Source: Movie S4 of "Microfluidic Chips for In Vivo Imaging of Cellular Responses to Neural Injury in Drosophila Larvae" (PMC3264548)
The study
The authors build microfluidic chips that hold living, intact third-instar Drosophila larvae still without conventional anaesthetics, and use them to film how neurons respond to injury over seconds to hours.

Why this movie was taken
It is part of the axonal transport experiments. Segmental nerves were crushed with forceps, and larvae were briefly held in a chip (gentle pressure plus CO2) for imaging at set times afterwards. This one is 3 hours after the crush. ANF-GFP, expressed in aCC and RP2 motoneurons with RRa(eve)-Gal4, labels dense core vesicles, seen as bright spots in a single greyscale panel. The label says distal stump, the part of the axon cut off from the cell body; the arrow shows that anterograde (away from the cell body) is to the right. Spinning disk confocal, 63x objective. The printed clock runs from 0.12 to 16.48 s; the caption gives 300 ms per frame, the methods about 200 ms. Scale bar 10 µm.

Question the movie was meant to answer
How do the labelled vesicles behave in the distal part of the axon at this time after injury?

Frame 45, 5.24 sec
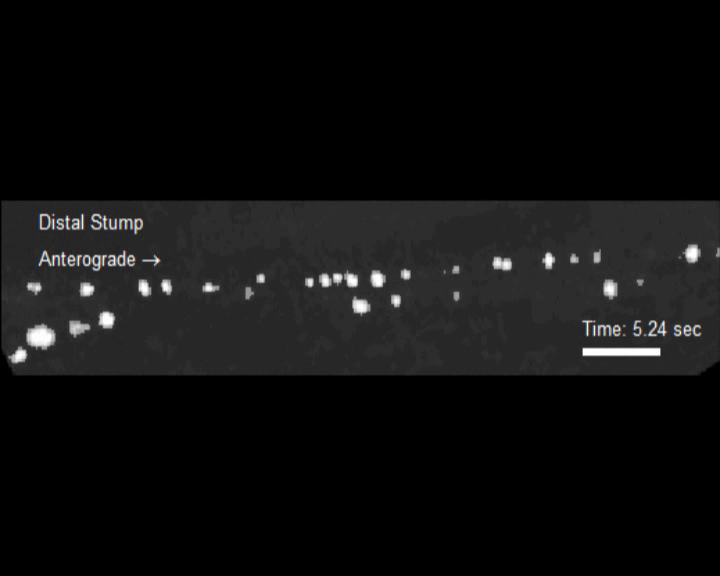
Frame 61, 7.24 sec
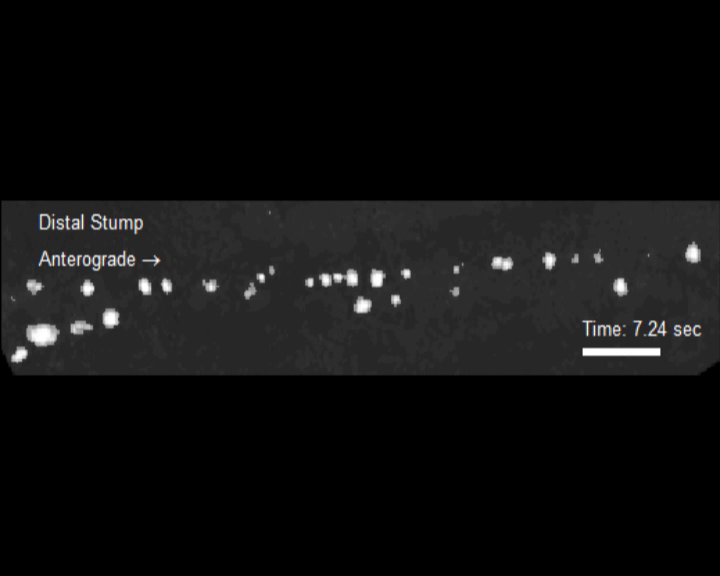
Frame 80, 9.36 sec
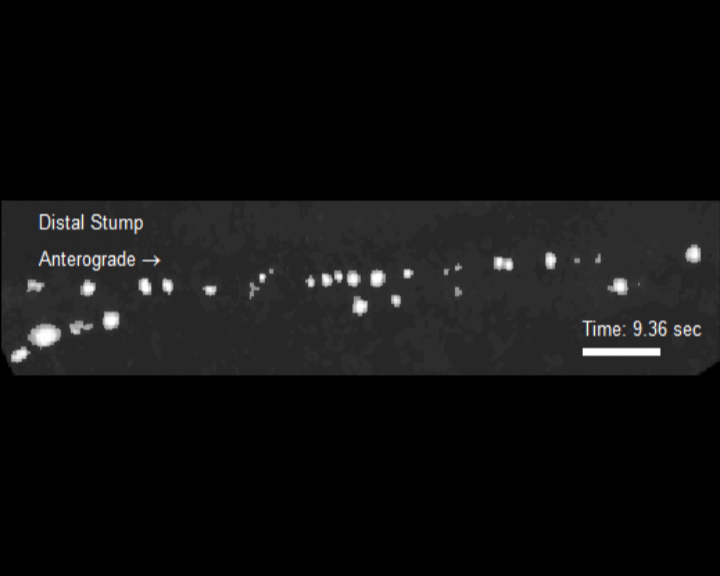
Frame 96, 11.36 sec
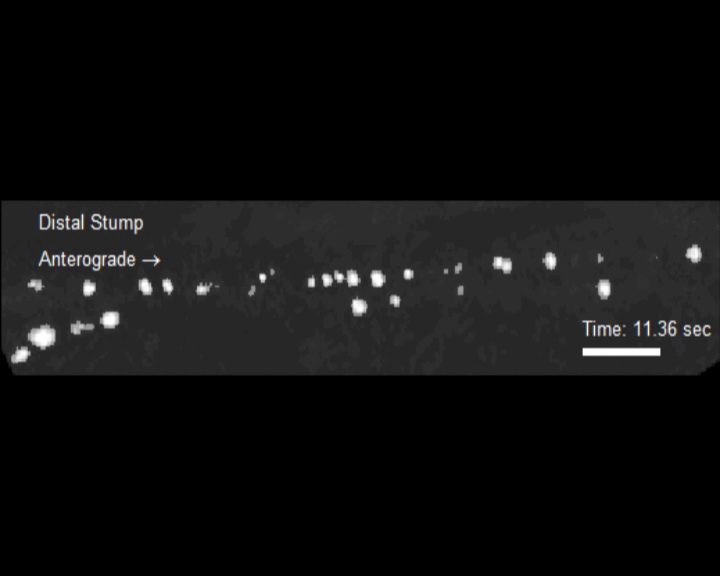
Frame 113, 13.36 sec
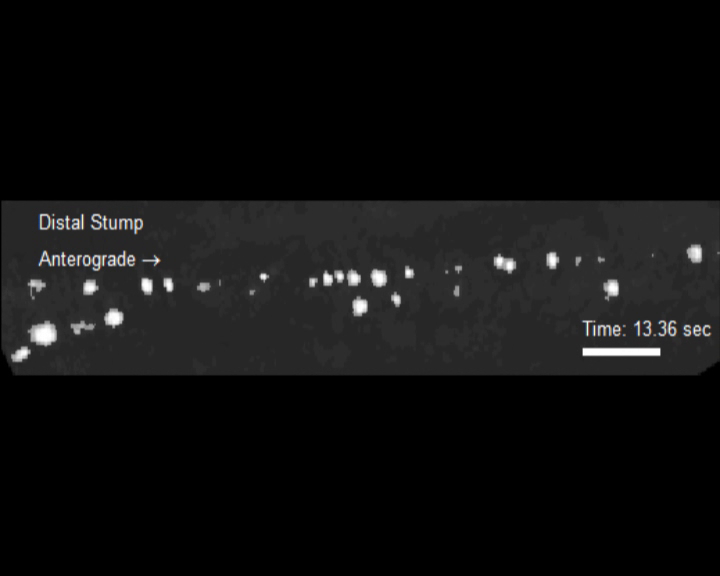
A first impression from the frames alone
The two shuttling clusters move out of step, which argues against one rocking force on the nerve. Seen: from 12.24 to 13.0 the distal cluster drops back toward the soma while the mid-proximal punctum moves outward. From 14.24 to 15.24 the directions swap, with the distal cluster gaining and the mid-proximal punctum retreating. Bright neighbours hold their spacing throughout. Inference: body-wall movement, chip pressure changes or haemolymph flow acting on the whole nerve should move both together, or keep a fixed phase. Independent reversals fit forces acting locally on each cluster, such as opposing kinesin and dynein or separate elastic tethers. If motors are responsible, some motor activity survives in a stump where net transport has stopped, so stalling would not simply mean loss of ATP.

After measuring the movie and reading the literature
Two loose vesicle spots jiggle independently
Three hours after a fly nerve is crushed, two spots of labelled vesicles in the cut-off part of one filmed nerve wander back and forth over about two micrometres without detectable coordination while most neighbours sit still, and their motion shows none of the directed runs seen in healthy transport, so it does not by itself show that motors are still working.

This concerns one pair of spots in one movie. Tests of cause (reduced motors, ATP depletion, faster imaging) could not be run, so the mechanism is untested.

Three hours after a nerve crush most vesicle spots in this distal stump are fixed. Two are not. After removing drift, the mid-proximal spot ranges 1.9 µm and the distal one 2.3 µm, with steps near 0.3 µm, against 0.04-0.06 µm for five stationary neighbours. The movie has 84 distinct images, at an inferred 0.2 s spacing.

Both of the first reader's opposed windows are real. They are chosen from a record in which opposed and matched episodes are equal, three each, as chance gives. Step correlation is 0.08, interval -0.14 to 0.29, and step sizes are uncoupled. So 'independent' is fair and 'opposed' is not. Against this, two lag searches gave uncorrected nominal results at the edge of the range, late positions correlate at 0.45-0.50 within chance limits, and a weak shared component would usually be missed.

The inference against a rocking nerve is right, but stationary neighbours already prove it. Asynchrony does not exclude separate flows if the spots lie in two axons, though two spots on the distal spot's apparent path do not follow it.

The step to motors is not supported. A test of run persistence flags 4 of 4 moving spots in the uninjured movie (step autocorrelation 0.58-0.80) and neither of these two (-0.07 each). The mid-proximal spot tends to step back and covers less ground than shuffled steps, like a caged particle. The distal spot does not clearly show confinement and holds a shifted place for some seconds, so brief motor tugs or changing attachment remain possible. Steps are large for passive motion, and fast reversals would be missed at 0.2 s. An uninjured spot also jitters in place, but it is a cluster of several vesicles, so this is a weak comparison; chip and CO2 also differed.

The source text calls the particles stationary aggregates, yet its Figure 3A plots the wiggling traces without discussing them. Its Discussion notes that microtubules fragment only from about 6 h, which leaves tracks available but does not show motor use. Retained ATP in severed rodent axons is already reported.

Conclusion: a small, sound observation with an over-extended mechanism. What is new is only a measured lack of coordination, and of directed runs, in motion that the paper had already plotted.

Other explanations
1. Residual kinesin/dynein tug-of-war (about 28%). For: axial motion; frame-to-frame speeds up to 4 µm/s, within the 0.1-5 µm/s the paper quotes; D's shifts; the authors say microtubules fragment only from about 6 h. Against: none of the run persistence that 4 of 4 control movers show. Reversals faster than 0.2 s would be missed, so not excluded.
2. Whole-nerve rocking, chip pressure or body-wall motion (<3%). Against: five neighbours step 0.04-0.06 µm while P and D step 0.3. This alone excludes it; asynchrony adds little.
3. Separate flow in each axon (about 5%). If P and D lie in two axons (aCC and RP2, not resolved here), separate flows would also be uncorrelated, a gap in the finding's logic. Against: on D's apparent path the looser spot low361 (r = 0.00) and nearly still low396 (-0.01) do not follow D. Weak point: both lower spots drift slowly back by 0.5-0.7 µm relative to the upper path, so the paths are not wholly rigid together.
4. Display threshold or composite-spot artefact (about 4%). P has a satellite and D is clipped, but two trackers agree.

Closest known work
Nearest: PMC3264548 (source, opened): same movie and kymograph. Left as new: only the measured lack of synchrony between two spots and the absence of directed runs.
PMC10662051 (opened, passages): in vitro, vesicles with dynein and kinesin-3 run, pause in a tug-of-war and reverse without regulators. It makes rival 1 possible; differs in being purified and showing clear runs.
PMC12772503 (opened by keyword; only the abstract returned): fly dense core vesicles become immobile when dynein or its adaptors are disrupted; no injury or synchrony in what I read.
PMC11134632 (opened): rat optic nerve crush raises stationary autophagic vesicles; proximal side, and small movements are pooled as stationary or bidirectional.
PMC10035771 (opened, passages): rodent distal stump loses ATP gradually and keeps some by glycolysis, so retained ATP is known in another animal.
PMC3627647 (opened, passages): vesicle transport of Nmnat2 in cultured neurites; nothing on shuttling after cutting in the passages returned.

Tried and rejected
Fixed-lag phase lock: nothing robust; two nominal edge-lag results disclosed. Systematic anti-phase motion: rejected, 3 opposed against 3 matched. Directed motor runs: 0 of 2 spots, against 4 of 4 controls. Shared bursts of activity: rejected. Corrected from the first draft: low396 is not a looser spot, so five and not six; confinement claimed for P only; the S3 jitter match weakened, because stills show several vesicles whose brightness changes, and its step size is 0.54 or 0.62 µm depending on tracker. Literature searches found no direct match.

